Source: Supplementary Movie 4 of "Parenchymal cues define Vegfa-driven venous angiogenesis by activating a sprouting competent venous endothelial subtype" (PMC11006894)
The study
The authors image trunk blood vessels in living zebrafish embryos, including mutants with a gain of Vegfa function, and ask how cells of the vessel wall (endothelial cells) and signals from neighbouring tissue shape vessel sprouting.

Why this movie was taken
It follows endothelial cells of arterial and venous identity in a venous intersegmental vessel (vISV), a vessel of the trunk wall, during vein remodelling. The embryo is a flt1-/- mutant, which lacks the Vegf-binding receptor Flt1; a companion movie films flt1-/- embryos injected with a morpholino against aplnra. The reporters are Tg(-0.8flt1:RFP), red, marking arterial endothelial cells, and Tg(flt4:mCitrine), green, marking venous ones. Single panel; confocal time-lapse of an embryo held in agarose with tricaine, shown as maximum projections. Two frames per hour from 49 to 66 h post fertilization (hpf), clock at lower left. Scale bar 20 µm.

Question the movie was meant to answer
How, if at all, do the positions and extents of the venous and arterial endothelial cells in the vISV change over this period?

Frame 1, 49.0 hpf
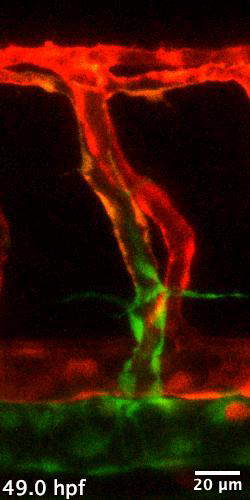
Blood in this trunk segment can travel between the dorsal longitudinal vessel along the back and the two axial vessels below, the dorsal aorta and, beneath it, the posterior cardinal vein. Intersegmental vessels first sprout from the aorta. A second sprout from the vein then joins some of them, and the aortic link is usually lost, leaving a vISV whose wall still contains arterial-derived cells. Flt1 normally traps Vegf ligand, so its loss in this embryo should leave more Vegfa available to the endothelium. The movie asks whether venous cells displace or replace arterial ones as the vein remodels.

At 49 hpf the vISV is a mosaic. Cells strong in flt4:mCitrine line its ventral part and join the cardinal vein, whereas higher up its wall carries both signals, which could mean retained arterial cells, cells in transition, or reporter protein persisting from an earlier identity. An RFP-only tube rises from the aorta, meets the vISV at about two-thirds of its height and overlaps it from there to the dorsal vessel. Two mixed-signal walls and separate RFP-only walls run side by side there, so this is probably a second vessel, perhaps the arterial partner on the other side of the trunk, rather than a branch of the vISV; much of the strong dorsal RFP would then belong to it. Thin mCitrine-positive processes reach sideways at mid-trunk, possibly from venous-derived cells near the horizontal myoseptum. Both tubes enclose lumen-like spaces, but flow cannot be judged from one frame.

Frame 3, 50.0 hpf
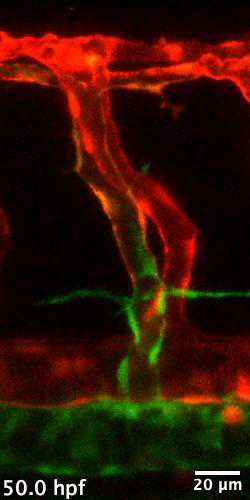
The vISV holds its arterial-venous mosaic over this hour while nearby endothelial cells probe the surrounding tissue. The strongly mCitrine-positive cells still line the ventral wall up to just above mid-trunk, with mixed-signal segments above them, so neither population has clearly displaced the other. Their cell bodies change shape slightly, consistent with rearrangement inside a stable tube.

Beneath the dorsal longitudinal vessel, a cell carrying both reporters extends a branched process ventrally. This resembles filopodial exploration by a sprouting cell, which excess Vegfa could encourage, though one hour cannot establish the cause. The mid-trunk process pointing away from the artery also lengthens. A small mCitrine-positive structure emerges beside the place where the artery and vISV cross; it may be the tip of a venous or lymphatic cell, but its origin is not visible.

The artery keeps its width and its base flares into the aorta, so it looks like an established, open vessel.

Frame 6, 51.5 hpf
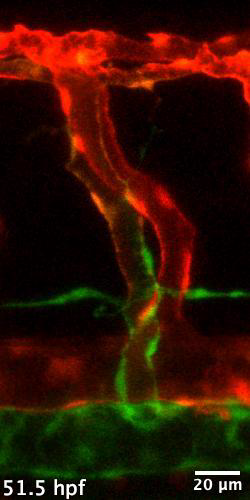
The vISV keeps its arterial-venous mosaic, while mCitrine-positive cells remodel around it. Inside the ventral wall, the broad mCitrine patch above mid-trunk condenses against the side facing the artery and edges dorsally by about 4 µm, a first sign of venous advance within the wall. A cell body on the opposite wall, just below mid-trunk, thins out and is lost from view by 51.0 hpf. The process on that side meanwhile thickens and lengthens by about 16 µm. One guess is that venous-derived cells are leaving along the horizontal myoseptum, as parachordal lymphangioblasts do in other embryos, but the thinning cell could simply have flattened.

The small mCitrine structure now has a likely source: its stalk traces back to the vISV wall where the artery crosses it, so a vISV cell probably extends it. It lengthens dorsally and thins while the double-reporter process above largely withdraws. In other flt1-/- embryos, extra sprouts likewise leave the dorsal part of vISVs, beside the neural tube, at about this age (PMC5234075). No contact is visible, so this is still exploratory protrusion rather than a new vessel.

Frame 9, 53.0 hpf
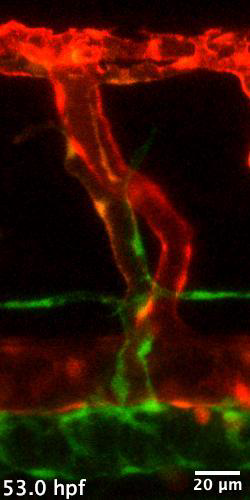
Venous signal creeps dorsally along one side of the vISV wall, while a mixed-reporter cell shifts ahead of it. The double-reporter cell body on the vISV wall where the artery crosses disappears there between 52.0 and 52.5 hpf. A similar one appears about 15 µm higher on the same wall. This is probably one cell moving dorsally, although a change of shape could look alike. Below it, the mCitrine-positive cell facing the artery moves up about 7 µm, and its thin leading part reaches the crossing. This order, with venous cells rising behind arterial-marked ones, is what displacement would look like; in other embryos venous cells push up a vISV in this way without arterial cells changing type (PMC6294260). The opposite wall keeps its mixed signal, so displacement is at most local.

The lateral mCitrine-positive cell body moves almost 20 µm away from the vISV, trailing a thin process, which strengthens the parachordal lymphangioblast guess. The weak sprout at the crossing thickens at its base without extending further, and the process from the dorsal vessel is fully withdrawn.

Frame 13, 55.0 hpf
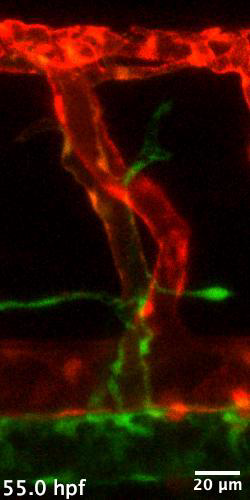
The leading venous cell climbs the vISV wall and then appears to leave it for the sprout. The mCitrine-positive body facing the artery rises another 6 µm by 54.0 hpf, making about 17 µm since 49.5; by 54.5 it is gone from there and signal builds where the sprout joins the wall, and by 55.0 the sprout's base is bright, almost 30 µm above the cell's position at 54.0. Probably one cell moved up and out, because in flt1-/- embryos nuclei travel toward the site of a coming sprout (PMC5234075). The sprout also broadens and branches, possibly helped by excess Vegfa, but contacts no vessel.

An RFP-strong cell slides ventrally about 25 µm between 53.0 and 54.0 hpf. Its path cuts across the vISV's lumen, so it probably moves along the wall of the overlapping artery. Endothelial cells in arterial intersegmental vessels can polarise ventrally, against flow (PMC6737902), but flow is not visible here.

Near the cardinal vein, one venous cell body becomes two smaller ones by 55.0, possibly by division. The lateral mCitrine-positive cells round up, and one then loses its compact body.

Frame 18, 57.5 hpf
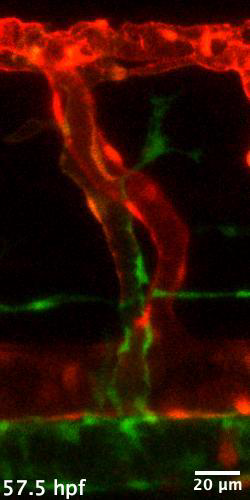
A second wave of venous cells now advances dorsally within the vISV wall. An mCitrine-positive cell at mid-trunk at 55.0 hpf stretches up the wall facing the artery, taking over the stretch that the first venous cell left. Its body climbs about 16 µm, led by a thin process toward the crossing. The RFP-strong cell it first lay against stays behind, but that cell lines the base of the artery, so the two probably overlap rather than compete for one wall. Another venous cell below rises about 10 µm along the opposite wall. Movement against venous flow could drive this, as it does in other vISVs (PMC6294260), but flow isn't visible; the first cell may also be heading for the sprout.

The sprouting cell's body has moved off the wall to its branch point, leaving a thin stalk and still contacting no vessel.

An arterial cell moves the other way: the RFP-strong cell at the crossing slides about 10 µm down the artery's inner wall. Mixed-signal cells in the vISV opposite stay put, so replacement is still partial.

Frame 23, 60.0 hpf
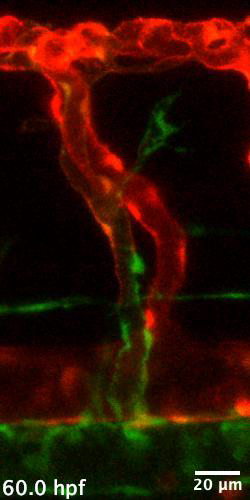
Mixed-reporter cells now drive most of the rearrangement, climbing the dorsal part of the vISV while the strongly venous cells pause. On the wall opposite the sprout, one mixed cell climbs steadily by almost 20 µm to just beneath the dorsal vessel. The RFP-strong cell beside its path moves little and lies outside the vISV's own wall, so it probably belongs to the overlapping artery. On the sprout-side wall, one long mixed body becomes two by 58.5 hpf: one part rises and the other settles at the sprout's base. A division or two overlapping cells separating could explain this. These cells may be arterial-derived cells being moved out ahead of the venous ones, or venous-derived cells with mixed signal; their lineage is unknown.

The leading mCitrine-strong cell gains only a few micrometres below the crossing, which weakens the idea that it is heading into the sprout. The sprout's cell body travels outward, farthest at 59.0 hpf, and ends about 10 µm further along, but its tip stays roughly 10 µm short of the dorsal vessel.

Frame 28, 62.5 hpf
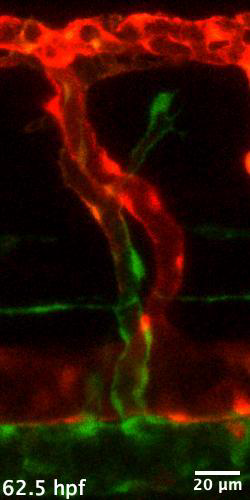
Cells carrying both reporters are now leaving the vISV and entering the dorsal vessel. The mixed cell on the sprout-side wall climbs to the junction by 61.5 hpf, turns along the underside of the dorsal vessel by 62.0, then flattens until its body is hard to pick out. Its counterpart on the opposite wall stays put. Another mixed body appears about 15 µm above the sprout's base at 62.0 while one remains at the base, so probably a second cell is following the same route. In other embryos, the arterial cells that first line a vISV end up in the dorsal vessel as venous cells move in behind them against the flow (PMC6294260). These mixed cells behave as that predicts, though flow and lineage aren't visible here.

The leading mCitrine-strong cell barely moves its body, though its thin front still reaches toward the crossing, so strongly venous cells remain below it. The sprout's tip reaches within about 5 µm of the dorsal vessel around 60.5-61.5, then retracts without visible contact, and its cell body gathers almost 10 µm higher. An RFP-strong cell, probably on the artery's upper wall, pushes out a pointed bulge, possibly an early protrusion.

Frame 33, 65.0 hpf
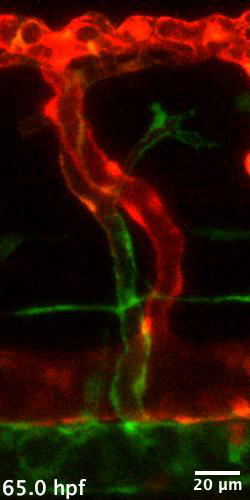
Venous cells fill the vISV wall further, through a probable division and another cell climbing from below. The leading mCitrine-strong cell enlarges and rounds at 63.0 hpf, then gives way to a beaded strand by 63.5 and a compact signal 12-15 µm higher by 64.0, while signal also gathers at the horizontal process below. Over the same frames a venous cell on the opposite wall fades from below mid-trunk as signal spreads up to that process, about 13 µm higher. The lower signal brightens as it does so, and could be a daughter, this arriving cell, or both. The chromosomes are unlabelled, so the division is not proven.

Ahead of them, the mixed cell above the sprout's base climbs about 13 µm along the sprout-side wall, and the mixed cell on the opposite wall reaches the dorsal junction by 64.0-64.5. A mixed cell still spans the sprout's base, so venous-strong cells have not passed it.

Arterial cells in the crossing artery continue ventrally: RFP-strong bodies on both walls shift roughly 7-8 µm toward the aorta. The sprout's body dips, then returns toward its tip as a side branch lengthens; it still contacts no vessel.

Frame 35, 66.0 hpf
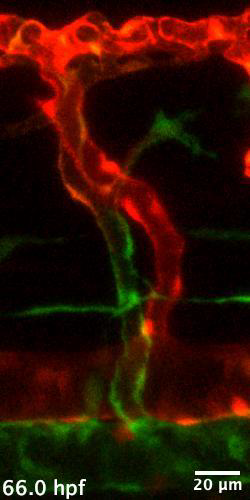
The vISV ends the movie as a partly sorted mosaic, with cell movement now slow and mostly local. On the wall opposite the sprout, the mixed-reporter cell beside the sprout's base stretches and climbs about 5 µm, continuing the dorsal drift of this population. The mCitrine-strong cells don't advance: two signal-rich regions remain, one below the crossing and one at the horizontal process, which fits the proposed division but doesn't prove it. Cells in the crossing artery also largely pause; it stays open and joined to the aorta, though at about 8 µm across below its bend it is narrower than the roughly 11 µm seen early on.

The sprout pulls in its dorsal tip and gathers its cell body at the branch point, while a side branch bends and re-extends without contact. The RFP-strong cell on the artery's upper wall sharpens its outward point, which remains short.

Across 17 hours, then, strongly venous cells extended their range modestly to just below the crossing, and mixed-reporter cells moved up ahead of them, some into the dorsal vessel. Displacement in the vISV is therefore under way but incomplete, and the brightest RFP-only cells belong mostly to the overlapping artery.

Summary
The vISV is one continuous tube from the cardinal vein to the dorsal vessel, and an RFP-only artery from the aorta overlaps its dorsal half, probably as a separate vessel. At 49.0 hpf flt4:mCitrine-strong cells line the ventral vISV and mixed-reporter cells line it above. From 49.5 to 54.0 hpf the leading venous cell climbs about 17 µm, then appears to leave the wall for a sprout at the level where the artery crosses. By 57.5 hpf a second venous cell has risen about 16 µm into the vacated stretch, and another climbs the opposite wall. Mixed cells ahead of them climb from about 58 hpf, and some reach the dorsal vessel by 62-64.5. A venous cell probably divides near 63-64 hpf, before movement slows by 66.0. This resembles known displacement of arterial cells by venous cells moving against flow (PMC6294260); flow and lineage are not visible here. Losing Flt1 should free more Vegfa, but this movie alone cannot show what that changes.

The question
Partly answered: venous cells extend dorsally and the arterial-marked cells of the vISV move ahead of them, without full replacement. The mCitrine-strong front in the wall gains roughly 16 µm between 49.0 and 66.0 hpf on the side facing the artery, ending about 10-15 µm below the sprout's base; on the opposite wall a venous cell rises about 25 µm from near the cardinal vein to mid-trunk. Only the cell that probably entered the sprout passes that level. Mixed-reporter cells move up the dorsal vISV and into the dorsal vessel (58-64.5), but others still line it at 66.0. RFP-strong cells are not lost, but most sit in the overlapping artery, so they say little about the vISV. The trunk also lengthens, so small shifts are uncertain. In the companion aplnra-morphant movie the mCitrine-strong front shows no comparable advance, but it is one vessel in each, and without a sibling neither shows what Flt1 contributes.

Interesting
First, an RFP-strong cell slides ventrally about 25 µm in one hour (53.0-54.0), and others in the same artery drift toward the aorta later. One study found no migration in arterial intersegmental vessels (PMC6294260), while another found cells there polarised ventrally, against flow (PMC6737902). I am moderately confident that these cells belong to the artery, because the moving cell crosses the vISV's lumen in projection. Optical sections, single-cell photoconversion and flow imaging would test this.

Second, the sprout persists for over 14 hours, branching and retracting without visible contact (51.5-66.0), once coming within about 5 µm of the dorsal vessel. In other flt1-/- embryos such vISV sprouts often retract, and those that last mostly join a neighbouring artery (PMC5234075), so it may simply need longer. The behaviour is clear but its cause here is a guess; compare siblings, add a brief Vegf-receptor inhibitor, and film for longer with neurons and neighbouring vessels in view.

Third, the dorsal vessel changes from two roughly parallel channels at 49.0 to a lattice of ring-like walls by 62.5-66.0. This could be splitting into several lumens or overlap of branches. The change is clear, its meaning uncertain; angiography with a junction marker in mutants and siblings would distinguish them.

